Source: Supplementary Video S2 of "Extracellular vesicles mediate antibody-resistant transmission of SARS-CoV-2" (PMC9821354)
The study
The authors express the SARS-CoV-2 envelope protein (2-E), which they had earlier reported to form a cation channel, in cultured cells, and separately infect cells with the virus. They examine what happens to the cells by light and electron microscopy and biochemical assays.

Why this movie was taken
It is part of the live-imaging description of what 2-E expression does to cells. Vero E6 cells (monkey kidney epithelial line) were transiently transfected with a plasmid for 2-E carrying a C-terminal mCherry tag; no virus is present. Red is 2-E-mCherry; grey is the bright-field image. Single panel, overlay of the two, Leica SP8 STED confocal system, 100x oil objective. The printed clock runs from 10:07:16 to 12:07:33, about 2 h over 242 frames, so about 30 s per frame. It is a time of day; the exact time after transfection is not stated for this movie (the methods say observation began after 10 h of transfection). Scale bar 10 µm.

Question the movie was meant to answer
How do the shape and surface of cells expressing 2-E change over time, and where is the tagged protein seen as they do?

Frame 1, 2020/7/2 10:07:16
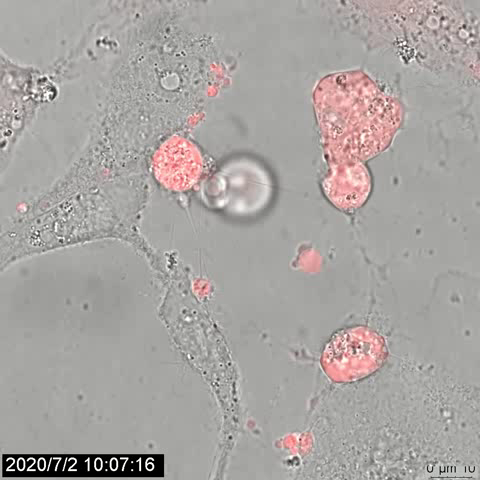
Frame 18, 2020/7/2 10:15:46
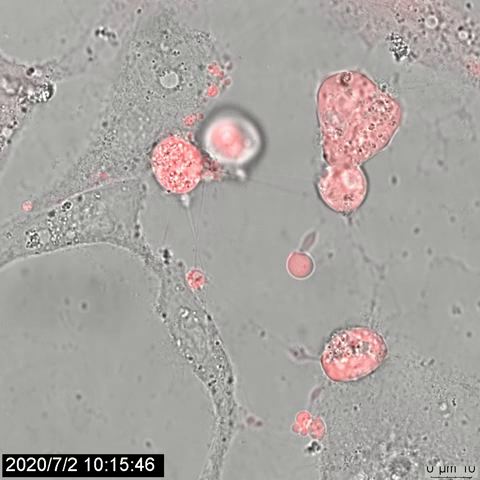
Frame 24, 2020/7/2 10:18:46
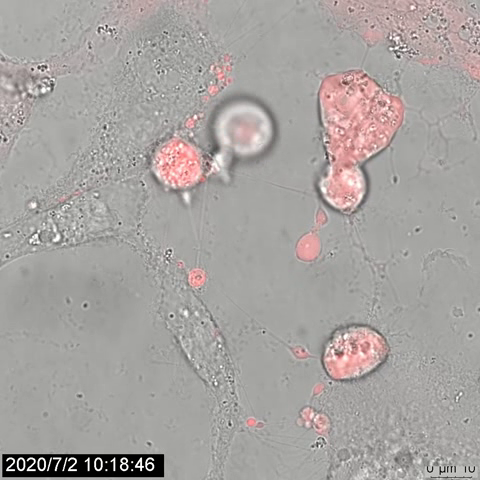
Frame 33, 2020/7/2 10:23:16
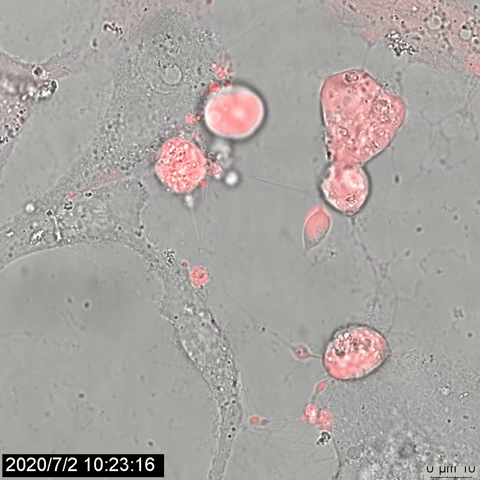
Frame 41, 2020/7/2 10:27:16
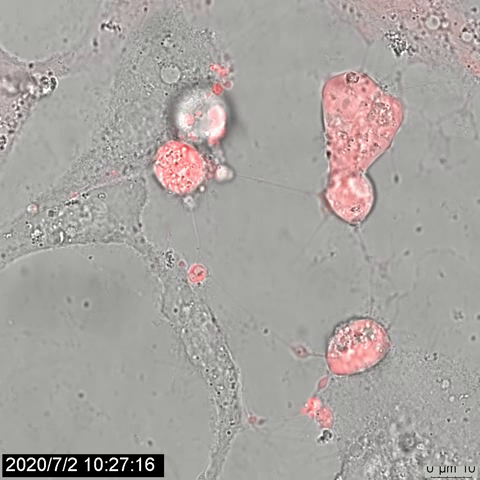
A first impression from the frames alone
Small labelled body pumps its contents between two lobes while travelling to a neighbouring cell. Frames: a sphere of about 6 µm carries a weakly labelled spindle lobe (14-18); the lobe then fills with label, the sphere shrinks (21-28), and by 33 there is one pointed body touching the pinched cell. One end retains a grey granular tip. Established: cell fragments with an actomyosin cortex can oscillate and blebbing fragments can move. Inference: this body may be a living, motile cytoplast carrying 2-E, rather than inert debris. No nucleus is recognisable, though the image can't exclude one.

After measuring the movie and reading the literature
Tethered cell fragment shifts contents, reaches neighbouring cell
One 6 µm fragment, shed among cells making the coronavirus envelope protein, put out bumps, passed about half its volume through a narrow neck into the lobe nearer a neighbouring cell, and ended up against that cell along a fine thread; what drives it was not tested.

What drives this body was not tested: there is no actin, myosin or DNA label, no inhibitor, and one case.

Cells making the SARS-CoV-2 envelope protein round up, bleb and shed large membrane-bound pieces, called 2-E-EVs in the source paper. The first reader picked out one piece, about 6 µm wide, and proposed that it pumps its contents between two lobes and crawls to a neighbour as a living cytoplast.

Part of that sequence misleads. The lobe that is grey at frames 14-18 and red from 19 does not fill then: the field changes focus and the sphere does not shrink. The true transfer comes later, at steady focus. The lobe nearer the pinched cell holds 11-18% of the volume at frames 19-25 and 56-62% at 27-32; four thresholds agree. The total stays within about 10%, and a neck of 2-3 µm persists until the body is single at frame 33. This is one net transfer, not repeated pumping. Blebs appear at frames 1, 2, 8 and 23.

The travel is real, about 13 µm in 11 min against a fixed background, but uneven: 14 of 24 steps go toward the cell side and 10 away. A fine thread joins the lobe to a knot beside the pinched cell before the move. The long axis points within about 20 degrees of that knot at frames 19-32, and the piece arrives as an angular body with threads at its corners. It then vanishes under or into the cell; one plane cannot say which.

I infer a tethered piece of cytoplasm with some residual contraction (about 55%). A passive piece on an elastic thread (about 30%) is close behind: it explains the direction but less easily the blebs. Independent crawling is not supported.

The source paper reports shedding, sliding, ropes and fusion, describes a vesicle in S3 'pulled backed by the elastic rope', and shows this body unmarked in Fig. S5b. Figs S1, S2, S7 and S8 are stills that do not show the transfer. I found no repeat of it in sampled frames of S1 and S3 or in other small bodies here. The nearest known behaviour is that of blebbisomes (PMC11906356), vesicles without a definable nucleus that bleb by contraction and move. What is left as new is small: blebbing and one shift of contents in one tethered 2-E-positive body. Blocking myosin while tracking many such bodies would separate contraction from pull.

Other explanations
R1. Passive fragment drawn by an elastic thread, contents moved through a passive constriction or by pressure differences (about 30%). For: thread and alignment, Fig. S5c 'elastic rope', S3 body drawn out to a spindle (elongation 1.13 to 2.0 over frames 84-100). Against: blebs at frames 1-8 and 23; retreat from 5.6 to 9.1 µm from the knot at frames 24-27 before approach to 3.1; but a body swinging on a thread could also retreat.
R2. Self-propelled blebbing cytoplast like a blebbisome (about 8%). For: blebs and smooth interior. Against: thread leads to the target; no steady direction (14 of 24 steps).
R3. Focus or z-movement (about 7% for the 25-28 step; accepted for 14-21). Against: focus measures flat at 20-33, both lobes sharp at 28-32, total about constant.
R4. Stage drift: excluded. Local flow: not excluded, since no free particle was tracked beside it, but fixed debris stays.

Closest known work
PMC9821354 (source, opened): reports sliding, ropes, pull-back and fusion in this system; the nearest for travel. Left as new: blebs on this fragment and its transfer between lobes, in 1 body.
PMC11906356 (blebbisomes, opened by passages): nearest for behaviour; large vesicles without a definable nucleus, contractility-dependent blebbing after release, motile, formed by retraction with a nanotube. Differs: motile normal and cancer cells, average 10 µm, no viral protein; no two-lobe transfer in the passages read.
PMC4490561 (beaded apoptotic strings, opened by passages): tethered beads, actomyosin-controlled; about formation, not return.
PMC6391022 (abstract only): cytoplasm flows into blebs at constant cell volume in zebrafish germ cells; same principle, whole cells.
PMC12540046 (abstract only): commentary on blebbisomes. Oscillating cell fragments are established knowledge; two searches did not return the primary paper, so it is not compared.

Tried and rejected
Filling at 14-21 as transfer: coincides with focus change. Reciprocal pumping: one net transfer. Stage drift: none. Free self-propulsion: thread to the target, and 10 of 24 steps away. Fusion with the cell: one plane cannot tell. Threshold effect on the transfer: rejected with 4 thresholds. Repeat in S1, S3 or other small bodies here: none seen. In a check, lobe splits at frames 1, 8, 16 and 26 are segmentation or channel-offset errors and were not used.

